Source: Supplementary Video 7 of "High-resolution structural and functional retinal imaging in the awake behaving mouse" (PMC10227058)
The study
The authors hold a mouse's head by an implanted headplate, let it walk on a wheel, and image its retina without anaesthesia, using commercial instruments and a custom adaptive optics scanning light ophthalmoscope (AOSLO).

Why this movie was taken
It tests repeated imaging over a long period. One awake, head-restrained mouse (C57BL/6J background, dilated pupil) was imaged in 10-min sessions, one every 1-1.5 h over about 10 h, spanning light and dark hours of its housing cycle. The operator adjusted the mouse's orientation by hand to aim at one target, a retinal vein. Left: greyscale AOSLO video of the vein, with a clock time printed above once a session is shown. Right: montage of session images, with border colour coding the time of each session. The contrast channel is not stated for this movie; it is probably label-free near-infrared (796 nm). Scale bars 50 µm, at a different magnification in each panel. Playback is not continuous real time across sessions.

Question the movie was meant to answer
How do the imaged field and image quality compare between sessions in one awake mouse?

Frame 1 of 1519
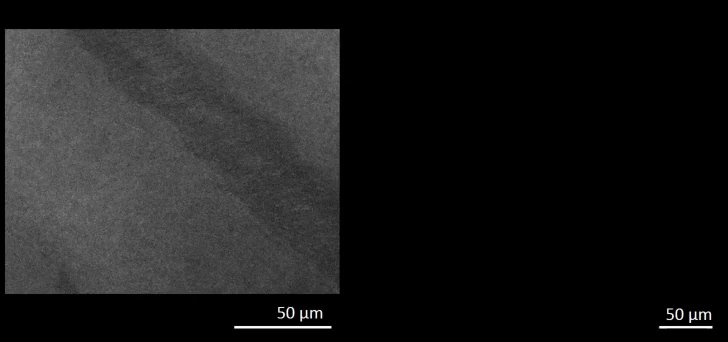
The system is a retinal vein in an awake mouse, carrying blood that has already passed through the capillary beds of the inner retina back toward the optic nerve head. Endothelium and pericytes or other mural cells form its thin wall, and the column of red cells inside absorbs and scatters light, so the lumen returns less of it than the surrounding neural tissue. Here the vein is a dark diagonal band, roughly 35-40 µm across by the scale bar, with fine mottled streaks in its lumen that are probably red cells caught during the scan; one frame cannot show flow or its direction. A smaller dark patch at the edge of the field may be another vessel.

Without anaesthesia, the mouse still moves its eyes, blinks, breathes and walks, and its arousal can alter heart rate and vessel tone. The eye must also keep its tear film and lens clear for a sharp image. The experiment asks whether the same vein can be found again, equally sharp, across about 10 h of light and dark.

At this moment the vein is in view with fairly distinct margins, so the optics are clear enough and the eye steady enough within this frame. The session montage is still empty, so there is no comparison yet.

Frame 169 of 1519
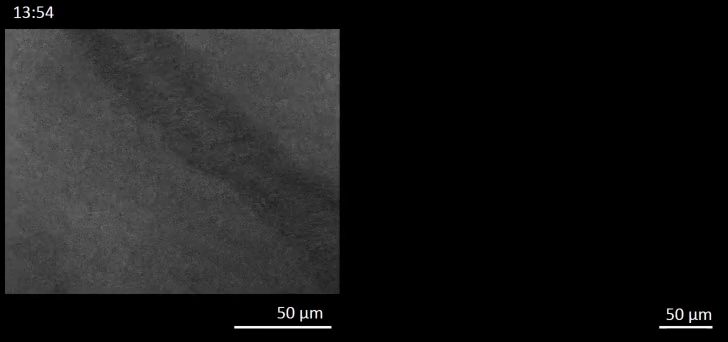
Through this first session, stamped 13:54, the vein stays in view while the awake eye makes mostly small movements beneath the scan. The vein and the dark patch beside it shift back and forth together by several micrometres, roughly a red cell's width or a little more, so the whole retina is probably moving rather than the vessel. Slow eye drift, breathing, the heartbeat and body movement could all contribute.

Once, midway, the eye moves more sharply: the vein kinks, the patch leaves the view for one scan, and the retina returns about 15% less light before recovering over the following scans. A small gaze shift or partial blink could do this; the target is not lost.

The vein's margins bow and step differently from moment to moment, probably because the eye moves while each image is scanned line by line. That makes brief apparent changes in caliber unreliable, and no lasting dilation or constriction stands out. The fine streaks in the lumen also rearrange, as expected if red cells are flowing, but they cannot be followed to give a direction.

The wall remains traceable, so the tear film and lens are still clear enough for this baseline session.

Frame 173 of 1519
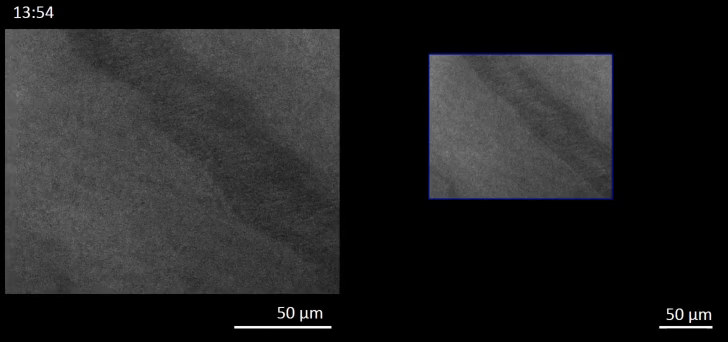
Nothing measurable changes in the vein over these few frames. The 13:54 baseline is now fixed as the first tile of the montage, the reference later sessions will be compared against. It holds the same stretch of vein and the dark patch near the field's edge, over a field of about 170 µm, so the eye was aimed at one place throughout the session.

In the tile, the vein's lumen is darkest along its two flanks and paler along its axis. The central column of red cells probably scatters more light back, while light striking the curved sides is deflected away; a cell-poor layer beside the wall could also contribute, and this image cannot separate them.

In the live view, the vein's margins again bow, and the vessel looks wider in its lower half. The eye is probably still drifting during each scan, so this is not evidence of dilation.

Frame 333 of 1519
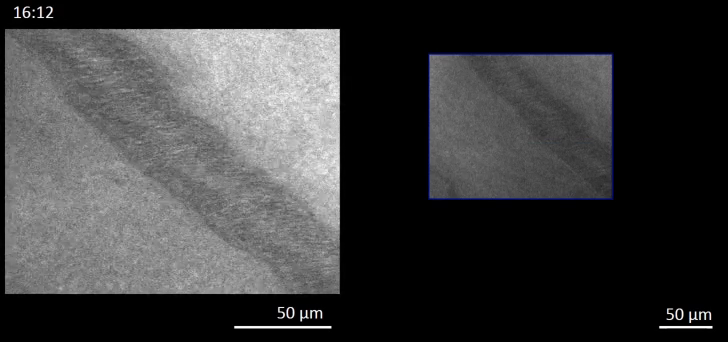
The mouse has returned to the scan about 2 h 20 min after baseline, and apparently the same vein is found again at 16:12. Its course and its width, still about 35-40 µm, match the first session, giving no sign of lasting dilation or constriction. The aim is not identical: the vein lies roughly 20 µm farther toward the side where the dark patch was, and that patch is now out of view.

The retina returns much more light than before, and the lumen's fine bright streaks stand out better. Clearer tear film, better pupil alignment or focus, or changed laser power or detector gain could each explain this, so it is not evidence of a change in the blood. The streaks differ in each view, consistent with flowing red cells, but they still give no direction.

The vein's margins kink and straighten repeatedly, often together on both sides, as expected from continuing eye movement during the scan rather than vessel contraction.

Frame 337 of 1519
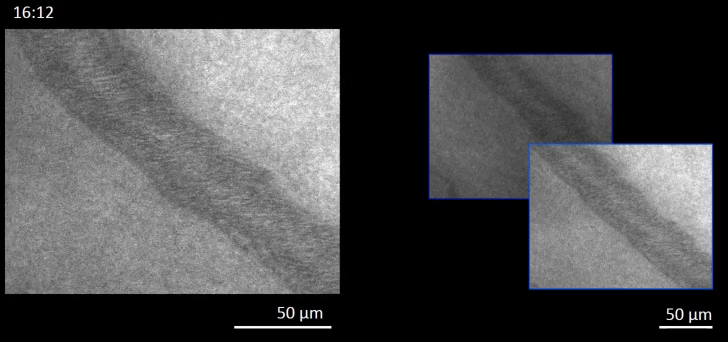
The mouse's eye has come back to the same vein, but probably to a neighbouring stretch of it. The 16:12 tile joins the montage about 125 µm from the baseline tile, mostly along the vessel, and overlaps it only at one corner, where the two vein segments line up. If the tiles are placed to register, this corrects my earlier note: the roughly 20 µm sideways shift missed a much larger displacement along a nearly straight, unbranched vein. It also explains why the dark patch disappeared: that tissue lies outside the new field. The similar width now mostly compares adjacent segments, so it is weaker evidence for unchanged tone at a single site.

An offset this small is probably a slight difference in eye rotation or head alignment. In the live view, the lumen's streaks rearrange again, consistent with flowing blood, while the wall's brief bulges remain best explained by eye motion during scanning.

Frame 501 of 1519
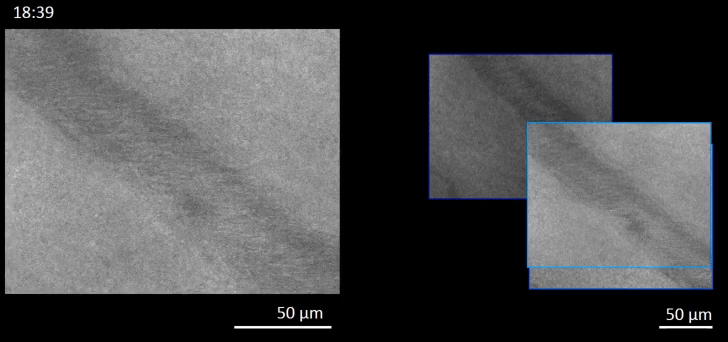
The mouse's eye is brought back at 17:19 to nearly the same stretch of vein. The 17:19 tile lies only about 20 µm from the 16:12 tile, and the vein keeps its course and a width of about 40 µm, with no convincing lasting dilation or constriction. Over the session the eye drifts slowly, by roughly 12 µm across the vein.

The vein is less distinct than at 16:12: its lumen contrasts less with the neural retina and its walls are softer. A slightly different focal depth, tear-film or lens clarity, or detector gain could explain this without any change in the blood.

A dark patch about 10-15 µm across overlaps one flank of the vein. It keeps its place there through the whole session while the lumen streaks rearrange, so it probably belongs to the wall or nearby tissue rather than to flowing blood. It could be a small tributary joining from deeper retina, seen because focus shifted; no flow through it is resolved. It persists in the view stamped 18:39, although the stamp may have changed slightly before the session did.

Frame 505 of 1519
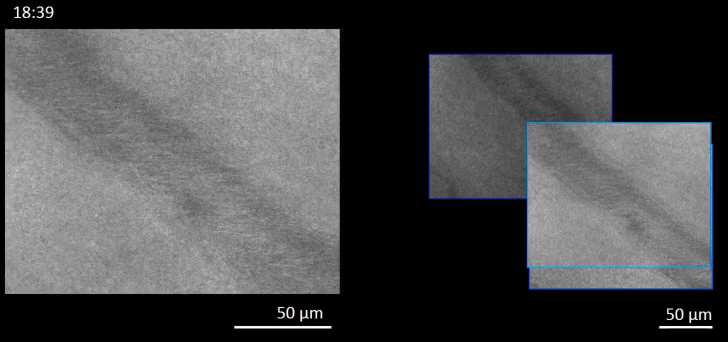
The vein shows no visible change over these few frames. Even the fine streaks in its lumen keep the same pattern, although flowing red cells and a drifting awake eye should alter it from one scan to the next. The live view is therefore probably a single image held on screen between sessions, so it says nothing about blood flow stopping or the eye becoming steadier.

The dark patch at the vein's margin lies within about 10 µm of its place in the third tile, and the wall and field around it match closely. That makes it more likely that the live view is still the end of the third session and that the 18:39 stamp simply appeared early. If so, the patch's persistence under the new stamp, which I noted earlier, does not yet show that it lasted from one session to the next. A distinct 18:39 image is needed to test whether it is a fixed structure, such as a joining tributary.

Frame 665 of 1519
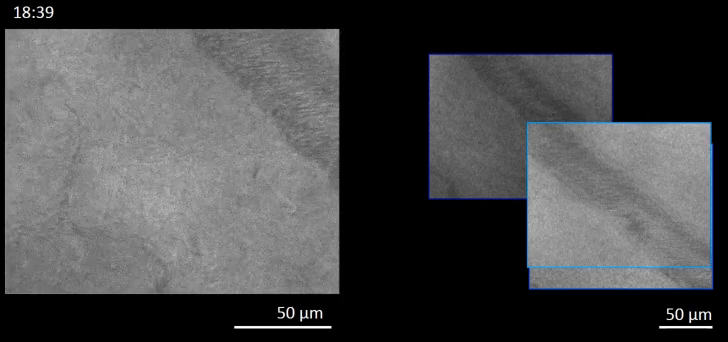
The mouse's eye has settled with its gaze offset by several tens of micrometres, so the true 18:39 session shows the vein crossing one corner of the field beside a broad area of neural retina. This confirms that the earlier view under this stamp was held over. The marginal dark patch cannot be tested, because this view may not include its stretch of wall.

The vein is crisp again and still roughly 40 µm wide where both margins show, with no convincing change in tone. Its lumen streaks are strong and keep rearranging, consistent with flowing red cells distorted by the line scan, but give no direction.

Thin, dark, curving lines cross the neural retina and shift together with the vein as the eye drifts. They are probably capillaries, though cell processes or tissue borders are possible. One seems to lead toward a short dark structure about 100 µm from the vein, similar to the baseline patch's distance; it may be the same small vessel, pending the montage tile.

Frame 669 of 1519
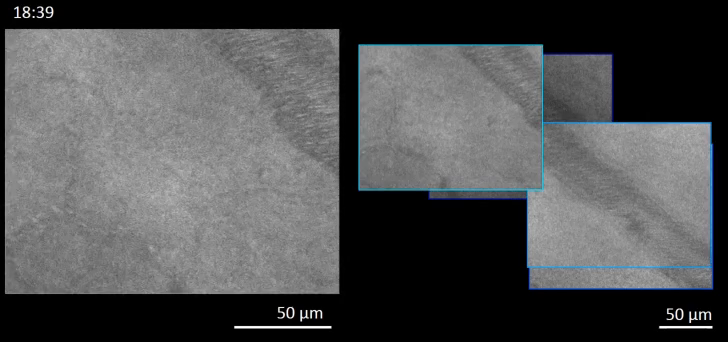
The mouse's retina shows a small structure that probably persisted from baseline. The 18:39 tile lies about 65 µm from the 13:54 tile and about 175 µm from the third, or roughly 2 and 5 degrees of eye rotation if the mouse retina spans about 34 µm per degree, as known from other work. The vein's margin continues smoothly from the baseline tile, and the short dark structure falls within about 10-15 µm of the baseline patch, with a similar thin line approaching it. The mismatch runs mainly along the straight vein, where alignment is hardest to judge, so they are probably the same small vessel or branch point, seen nearly five hours apart.

The third session's wall patch lies outside this tile and remains untested.

The eye makes one small drift of about 8 µm, moving vein and tissue together. The live view then barely changes and is probably held again, so its steady streaks do not mean stalled blood.

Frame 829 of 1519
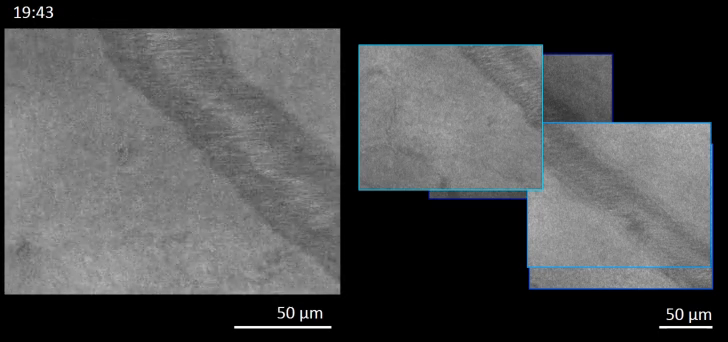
The mouse's eye returns at 19:43, almost six hours after baseline, to a stretch of vein whose surroundings can be recognised. A small dark structure again lies just over 100 µm from the vein's near wall, and a fainter spot between them keeps nearly the same relation to both as at 18:39. This strengthens the view that the patch seen since baseline is a fixed structure, probably a small vessel or branch point; no flow in it is resolved. Relative to it, the eye's aim has moved about 80 µm since 18:39, bringing the vein fully into view.

The vein remains about 40 µm wide, with no lasting change in tone. Its walls ripple and straighten from view to view while the patch shifts by about 10 µm, so eye drift during the scan still explains the bending. The paler axis persists along the lumen while its fine streaks rearrange, as expected if red cells keep passing through a stable optical profile. The vein is still sharp, so the eye's optics remain clear.

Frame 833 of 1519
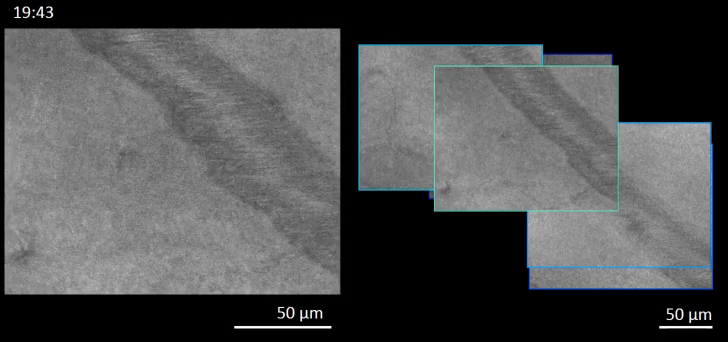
The mouse's eye has been brought back almost to its baseline aim nearly six hours later. The 19:43 tile lies only about 12 µm from the 13:54 tile, about a third of a degree of eye rotation. The small dark structure falls within about 5 µm of its place in the 18:39 tile and near the baseline patch, further evidence that it is fixed tissue anatomy.

With nearly the same stretch of vein in view as at baseline, its similar width, about 40 µm, is now better evidence that tone has not changed lastingly. The walls meet the third tile only to within about 10-20 µm, so small caliber differences remain unreadable. That session's wall patch lies just outside this tile, still untested.

In the live view, both vein walls shift together by about 13 µm where the scan is near its start, while the tissue spots lower down barely move. The eye probably moved during the scan; the vessel did not constrict.

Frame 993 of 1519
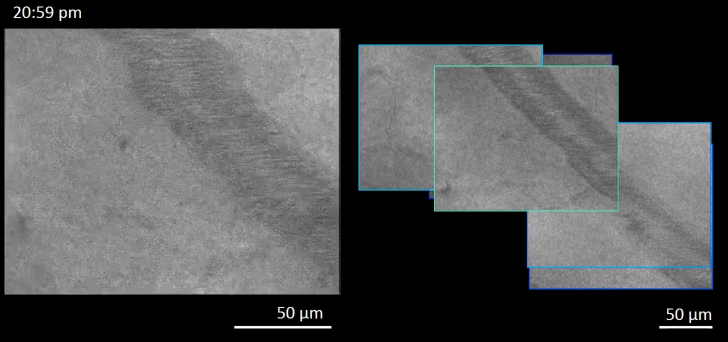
About seven hours after baseline, at 20:59, the mouse's eye is back within roughly 10-20 µm of its 19:43 aim, and the retinal anatomy is unchanged. The small spot beside the vein and the dark patch farther out keep their separation of about 70 µm to within a few micrometres, so both are probably fixed structures. A third dark spot, inside the vein's near flank about 35 µm from the inner spot, holds the same relation to it in both sessions while the lumen streaks rearrange, so it is probably attached to the wall or adjacent tissue.

The vein now runs about 5° steeper across the scan, and the line joining the two outlying spots has turned by a similar amount, so the head or eye has probably rolled slightly between sessions.

The vein is still about 40 µm wide, with no lasting change in tone. Both walls kink together at times, while the spot wanders over about 15 µm; eye drift during the scan explains this better than contraction.

The lumen's paler axis persists at only about half its 19:43 contrast, and fine streaks fill most of the vessel's width. They keep rearranging, so red cells are probably still flowing. A slightly different focal depth probably explains the weaker axis, although altered flow or red-cell distribution cannot be excluded.

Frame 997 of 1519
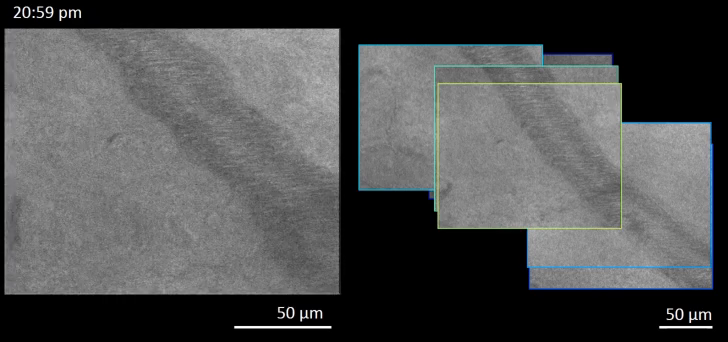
The mouse's eye has been brought back to the same patch of retina about seven hours after baseline. The 20:59 tile lies about 17 µm from the 19:43 tile, roughly half a degree of eye rotation. The outer dark patch falls within about 3 µm of its 19:43 place and the spot nearer the vein within about 10 µm, strengthening the case that both are fixed structures. The third session's wall patch lies just outside this tile.

A thin dark line runs from a small spot about 30 µm away to the vein's near wall, and a dark band continues in nearly the same line across the lumen. Both recur through the session, and a similar thin line met the near wall at 19:43. They are probably a small tributary entering the vein or a vessel crossing it; no flow in it is resolved.

Both vein walls meet their 19:43 course only to within 10-15 µm, displaced in the same direction, so this is probably scan distortion, not a change in tone.

In the live view, the spot stretches into a short arc and the lower vein bends, as expected if the eye moves during the scan. The lumen's paler axis is faint, much as through the rest of the session.

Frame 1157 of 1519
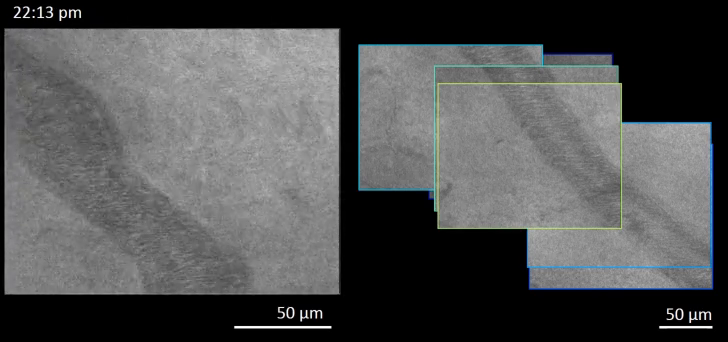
The mouse's eye has returned at 22:13, just over eight hours after baseline, with its gaze offset by roughly 55 µm across the vein compared with 20:59. The retina on the vein's other side is now in view, and the spot and outer patch followed since baseline cannot be tested. A faint dark spot about 50 µm beyond the vein's wall usually wanders by 15 µm or less, with the vein, so it is probably fixed tissue, perhaps a small vessel, carried by eye drift.

Late in the session the eye jumps once: the spot is displaced about 35 µm, mostly along the vein, the walls kink, and the retina dims by about 13% before largely recovering. A quick gaze shift with a partial blink or pupil misalignment could cause this.

The vein remains about 40 µm wide where both walls can be traced, with no lasting change in tone. Its walls step and bulge briefly, most obviously at this jump and near the end, and straighten between these episodes, so scan distortion remains the likeliest cause.

Fine streaks fill the lumen and keep rearranging, consistent with flowing red cells. A paler axis is hard to see in any one view but is still present, faintly, when views are averaged. The neural retina is slightly brighter than at 20:59; focus, pupil alignment or gain could explain this, but the optics are evidently still clear.

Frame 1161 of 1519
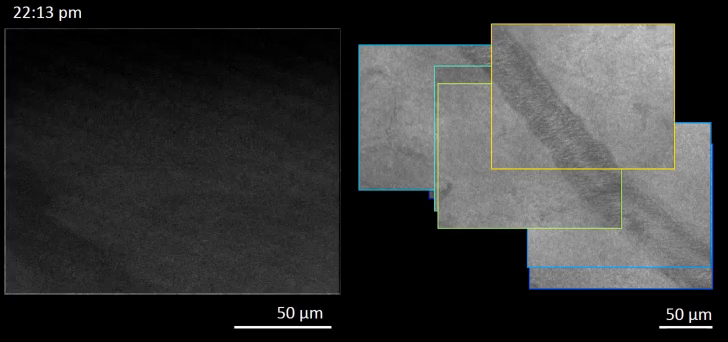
The awake eye briefly stops returning light from the retina, probably because the mouse blinks. The vein's upper part kinks first and the retina dims slightly; in the next view the field is almost black after only a faint return at the start of the scan. Then a dim return, about a fifth of normal, builds along the scan with the vein just traceable, as a reopening lid would allow. The vein is shifted by several tens of micrometres, so the eye has probably moved as well.

The 22:13 tile joins as this dim view appears. In earlier sessions the tile also joined at the last view, so this is probably the end of the 22:13 session rather than the start of the next. A dropped laser or detector signal is a less likely alternative, given the vein's shift. The vessel itself need not have changed.

In the tile, the vein meets its 20:59 course to within about 10 µm at a similar width, so its tone still shows no lasting change. The tile lies about 75 µm from the 20:59 tile, mostly across the vein. The faint spot sits on retina outside earlier tiles, so its persistence across sessions remains untested.

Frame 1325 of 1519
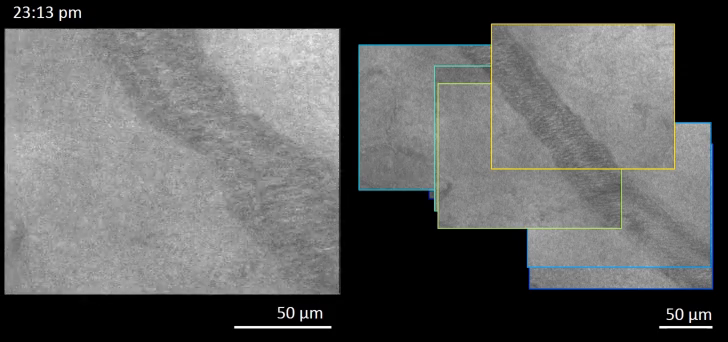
The mouse's eye is back near its 20:59 aim about nine hours after baseline, and the retinal anatomy is still recognisable. A small dark structure again lies about 100 µm from the vein's near wall, matching the outer patch followed since baseline, so it is probably fixed tissue, perhaps a small vessel. The fainter spot nearer the vein is hard to see in single views.

The vein is still about 40 µm wide, with no lasting change in tone. Its walls kink together and straighten again, as expected from eye drift during the scan, while the lumen's streaks keep rearranging, consistent with flowing red cells.

Twice, early and again later in the session, the retina dims by about a quarter to a third and the vein is thrown into several kinks at once. In these episodes it moves about 15 µm, then about 25 µm, toward the patch's side, and it returns over the next few views as brightness recovers. Dimming together with a sharp movement suggests a partial blink or a brief gaze shift that misaligns the pupil; a disturbed tear film is also possible. The rapid recoveries argue against lasting clouding.

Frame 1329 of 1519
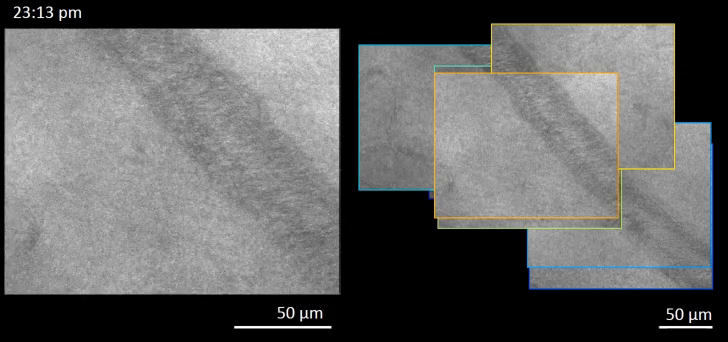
The mouse's eye has again been brought back to nearly the same retina, more than nine hours after baseline. The 23:13 tile lies about 10 µm from the 20:59 tile and about 8 µm from the 19:43 tile, roughly a quarter to a third of a degree of eye rotation. The outer dark patch falls within about 5-6 µm of its 20:59 place. A faint spot lies about 70 µm from it toward the vein, the spacing measured earlier, so the inner spot is probably still there. The dark spot in the vein's near flank also reappears about 30 µm from the inner spot, and all three remain best explained as fixed tissue.

The vein is still about 40 µm wide, and its paler axis shows between darker flanks, somewhat more clearly than at 22:13 but still well short of 19:43. Its walls step by roughly 10-15 µm from the 22:13 tile near the top of the overlap, too large an error to read small changes in tone.

In the live view, the kinked vein straightens abruptly and the patch shifts about 10 µm, as eye movement would produce. The outline then barely changes, so the image may be held.

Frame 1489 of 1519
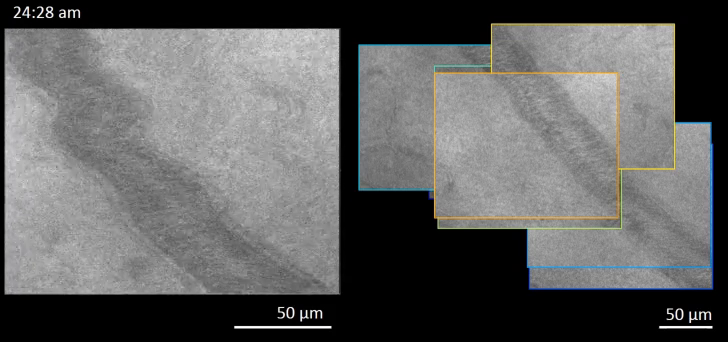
The mouse's eye is aimed at the vein again about 10.5 h after baseline, at 24:28 (00:28), with its gaze offset by about 40 µm across the vessel relative to 23:13. The vein's dark lumen is about 39 µm wide, with no lasting change in tone that can be separated from focus. Its walls kink at the same scan height, straighten and kink again, so eye drift remains likelier than contraction.

The lumen looks darker and more uniform. Its paler axis is at its faintest so far, though it remains present when views are averaged, and its fine streaks keep rearranging, consistent with flowing red cells. The walls are crisper, and a thin band borders one side in most views. This could be the vessel wall or a cell-poor plasma layer, with focus slightly different from before; an edge effect is also possible. The tear film and lens are evidently still clear.

A faint dark area about 55-60 µm beyond the vein could be the spot seen at 22:13, giving a first hint that it persists. Two small dark spots on the vein's near side stay with it through the session. The montage has no tile for this session yet to test the matches.

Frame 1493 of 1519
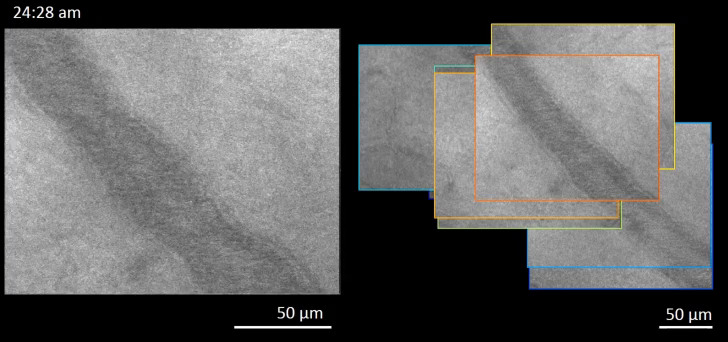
The mouse's eye has been brought back to overlapping retina in a ninth session, about 10.5 h after baseline. The 24:28 tile lies about 40 µm from the 23:13 tile, just over 1 degree of eye rotation and mostly across the vein.

A faint structure beyond the vein lies 10-20 µm from the 22:13 spot. On the near side, two small dark spots about 40-45 µm apart resemble a pair near the thin line at 20:59, each displaced by about 20-25 µm. Moving this tile, mostly along the straight vein, would bring all three closer to their partners, so they are probably the same fixed structures, though scan distortion makes the match loose.

The lumen's dark core reads just under 40 µm across, about 5 µm narrower than at 23:13. A faint band flanks it, so focus or scan distortion probably explains this; slight constriction cannot be excluded. In the live view, the upper vein straightens while its lower part bends, consistent with eye drift.

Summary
A retinal vein returns blood from the inner retina's capillary beds toward the optic nerve head. Its blood column makes it darker than the surrounding neural retina. Over nine sessions, from 13:54 to 24:28 (00:28), the vein kept its nearly straight course and a width of about 38-44 µm. No lasting dilation or constriction stood out, although scan distortion of 10-15 µm and changes of focus would hide small ones. Lumen streaks rearranged during live viewing, consistent with flowing red cells, but gave no direction or speed.

The awake eye supplied most of the visible change. Drift moved vein and tissue together and kinked the walls within line-by-line scans; in the same study's awake-versus-anaesthetised video, an awake mouse's vessel kinks likewise while the anaesthetised mouse's keeps nearly one outline. Sharper movements came with brief dimming once at 13:54, once at 22:13 and twice at 23:13. The 22:13 session ended with the retina nearly black, probably a blink.

The eye was aimed about 125 µm from baseline at 16:12, nearby at 17:19, and about 65 µm from baseline at 18:39. From 19:43 onward the fields clustered within roughly 75 µm of one another. From 20:59 the vein and landmarks were turned by about 5°, so the head or eye probably rolled slightly.

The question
The movie answers this clearly for field and partly for quality. All nine fields, each about 170 by 135 µm, or about 5 degrees of visual angle (PMC7556865 gives 170 µm for 5 degrees), fit within roughly 330 by 250 µm. The same vein therefore returned each time, but the aim varied: 19:43 and 23:13 lay only about 8 µm apart, and 16:12 and 18:39 about 185 µm apart. The montages at frames 501, 829, 1161 and 1493 show this. Placement along the vein at 16:12 and 17:19 has no shared landmark to check it.

The vein stayed traceable in every session apart from brief dimming, with no progressive clouding. The baseline was dim (frame 1), the third session softer (501), and 19:43 and 24:28 crisp (829, 1493). Focus, tear film, pupil alignment and gain cannot be separated. Each tile is probably a single chosen frame, and one animal without resolution measurements limits the conclusion.

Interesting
1. A small dark structure lies about 100 µm from the vein at 13:54, 18:39, 19:43, 20:59 and 23:13, with an inner spot about 70 µm from it in the last four. A third spot sits in the vein's near flank at 19:43, 20:59 and 23:13, unmoved while lumen streaks rearrange. At 20:59 a thin dark line reaches the near wall and a band continues across the lumen, perhaps a tributary or crossing vessel. All are probably fixed tissue, with moderately high confidence; their identity is a guess. Fluorescein angiography and a focus series would test this.

2. The lumen's pale axis between darker flanks is present in every session where the vein's full width can be profiled, but varies: about 40% of the vein's contrast at 19:43 (frame 829), 15-26% otherwise, faintest at 24:28. Focus probably explains this, but red-cell distribution or flow could contribute; my confidence in a blood change is low. Fixed-focus line scans measuring red-cell velocity, with heart rate and locomotion recorded, could separate these.

3. A dark patch 10-15 µm across overlaps the vein's flank throughout the 17:19 session (frame 501). It could be a joining tributary, a mural cell or a focus effect; confidence in any identity is low. At 16:12, whose field should cover the site, averaging shows at most a slight darkening of that flank, and later tiles missed it. Re-imaging there through focus, with a pericyte reporter or plasma dye, would test it.

